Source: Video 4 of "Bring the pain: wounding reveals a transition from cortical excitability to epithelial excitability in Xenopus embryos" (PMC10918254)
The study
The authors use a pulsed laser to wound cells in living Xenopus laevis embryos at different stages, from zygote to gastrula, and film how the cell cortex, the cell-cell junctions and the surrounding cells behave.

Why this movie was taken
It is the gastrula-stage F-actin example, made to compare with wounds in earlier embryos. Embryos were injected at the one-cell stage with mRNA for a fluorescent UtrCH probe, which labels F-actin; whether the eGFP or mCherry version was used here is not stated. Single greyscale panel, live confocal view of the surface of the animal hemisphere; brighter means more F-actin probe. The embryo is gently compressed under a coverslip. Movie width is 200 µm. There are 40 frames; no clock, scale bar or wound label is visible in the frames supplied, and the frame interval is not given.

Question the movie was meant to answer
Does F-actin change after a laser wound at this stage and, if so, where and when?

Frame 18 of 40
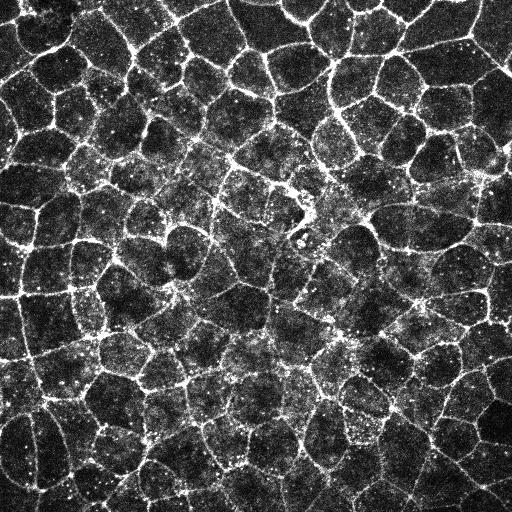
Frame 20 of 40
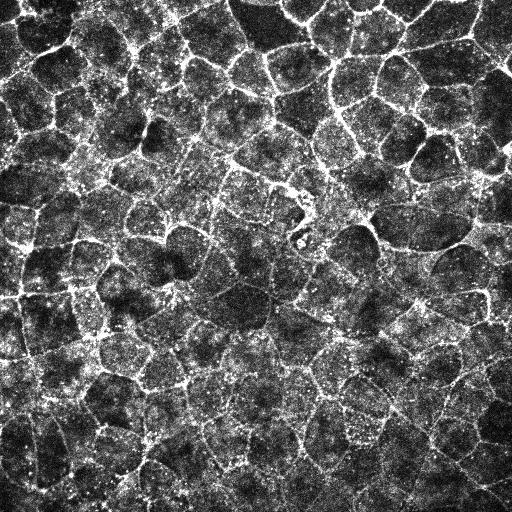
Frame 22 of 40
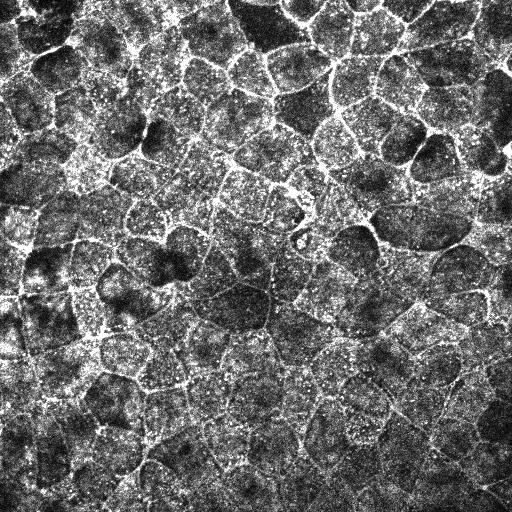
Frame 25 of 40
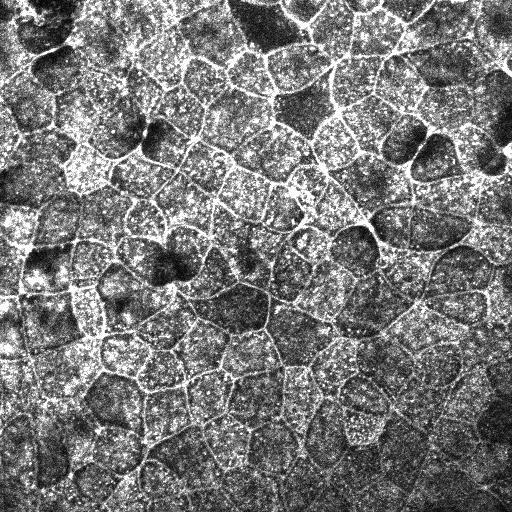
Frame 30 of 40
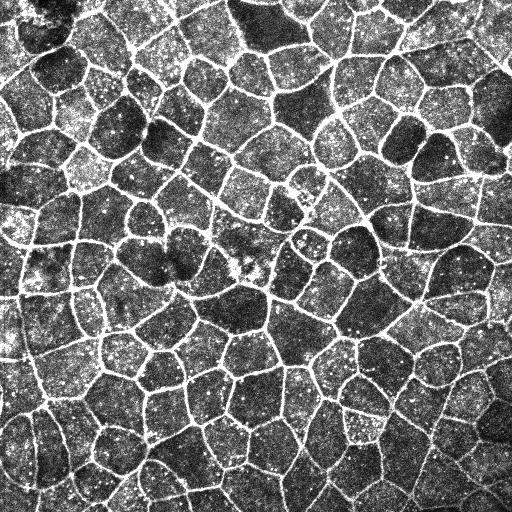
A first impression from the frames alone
Medial actin is excluded around probable young division borders while furrow F-actin drops and later partly returns. Seen: dark zones lie on both sides of the shared border in three separate pairs or lobed cells while the rest of the same apices brightens. In the upper pairs the border shows as a compact bright spot within the dark zone, then as a longer thin border late in the movie. In the two-lobed cell the fuzzy spot between the lobes nearly vanishes in frames 20-29 and returns as a patchy line. A similar fuzzy spot near the right edge also becomes hard to recognise during the wave. Repetition argues against one odd cell. Known: cytokinesis and wound repair both rely on RhoA-driven actomyosin. Inference: the two may compete for regulators or actin, or the furrow may deepen briefly and dip out of focus. Division state is judged from shape only.

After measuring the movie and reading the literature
Wound-triggered actin skips strips beside a few borders
When a laser wound makes actin flash across the surface of one frog gastrula, strips on both sides of 5 of 314 cell borders stay dark; three of these look like fresh division borders, but single-plane imaging cannot tell whether actin is missing there or the surface is out of focus.

What cannot be tested comes first: the movie is a single plane of one embryo with one wound, with no membrane, chromatin, Rho or myosin signal. It can show where the F-actin signal fails to rise, not why.

A laser wound makes F-actin rise over the apical surface of most cells in view. At ordinary borders the peak is slightly higher beside the border than deep in the cell (121 versus 106). At 3 of 3 named pairs the reverse holds. I scored 314 borders by how dark both flanks are; these three are the lowest (0.43, 0.47, 0.51; median 1.16). Their flanks never rise more than 1.3 fold, against a median of 2.9. The sites were picked for darkness, so this confirms the pattern and not its cause.

Furrow F-actin falls and partly returns in the two-lobed cell (183 to 62 to 133), the upper-left knot (199 to 119 to 174) and the right-edge spot (97 to 54 to 87), but hardly at the upper-right pair (0.87). Nor is the fall special to these sites: 15% of borders fall below 0.9 and one near the wound falls to 0.42.

Are they division borders? Only one of the three has support beyond shape: the published 06:00 panel shows a continuous junction between the lobes. Two older-looking daughter pairs have no gap. Against a division-only rule, the fourth darkest border (61|62) is probably not a sister border, the fifth lies beside an abnormal patch, one ordinary border has a one-sided dark patch, and two whole cells respond poorly.

Two causes remain about equal. The cortex beside young division borders may be refractory; the source paper states that spontaneous waves are excluded from the equator in anaphase, so this would be a new setting for a known kind. Or the surface may slope or sink there, leaving the new cortex out of plane; flanks and furrow fading together fits this, and Methods mention no z-stack. Bright borders inside the dark zones of the upper pairs argue against simple defocus but do not exclude it.

Figure 4A prints the dark pairs without comment. No other supplied movie shows a gastrula F-actin wave (Video 2 opened, not viewed). I keep the claim narrow: real gaps at three probable young division borders in one embryo, cause untested.

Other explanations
1. Geometry/focus (about 40%, as likely): a sloping or deepening furrow, or an epithelium moving in z, puts the new apical cortex outside the single plane. For: furrow spot and flanks change together in the two-lobed cell (183 to 62 to 133); that furrow is blurred before the wound; ordinary junctions also lose contrast in frames 19-24; Methods mention no z-stack. Against: bright borders stay visible inside the dark zones of the upper pairs, though a tall lateral border could do that while the apex is out of plane. 
2. Cell or border heterogeneity unrelated to division (about 15%): 61|62, cell 73, cells 9 and 28. 
3. Inward spread not yet arrived (about 3%): junction-to-centre spread is reported, but here the border side is dark and never fills. 
4. Drift, bleaching, display (about 2%): checks. 
Competition for RhoA or actin between wave and furrow (the reader's inference) is an untested sub-case of the refractory reading; weak furrow loss at the upper-right pair (0.87) counts against it.

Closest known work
PMC10918254 (source) is the only paper opened. Same: this apical wave, and a statement that spontaneous nonfurrow F-actin waves are excluded from the equator in anaphase (citing Swider 2022, which the search did not find and I did not read). Left as new: gaps in a wound-induced apical rise beside three probable young division borders in a gastrula, with furrow F-actin falling at some. 
Abstracts only, not opened: PMC9206115 (RGA-3/4 at the cytokinetic apparatus chases Rho waves; no wounding); PMC5140269 (calcium-mediated actin reset; cortical actin falls); PMC12516192 (wound lysate/ATP contracts Xenopus epithelium; fits a shape change); PMC5361196 (tension on cadherin in dividing Xenopus cells). Since these were not read in full, an earlier report cannot be excluded.

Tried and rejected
Drift and bleaching and delay rejected. First right-edge spot position was wrong and redone. First segmentation over-split cells and was merged. Comparing dark levels to separate cytoplasm from outside medium was inconclusive. Not upheld: furrow loss at every site (upper right 0.87), and gaps confined to division borders (61|62, cell 73).

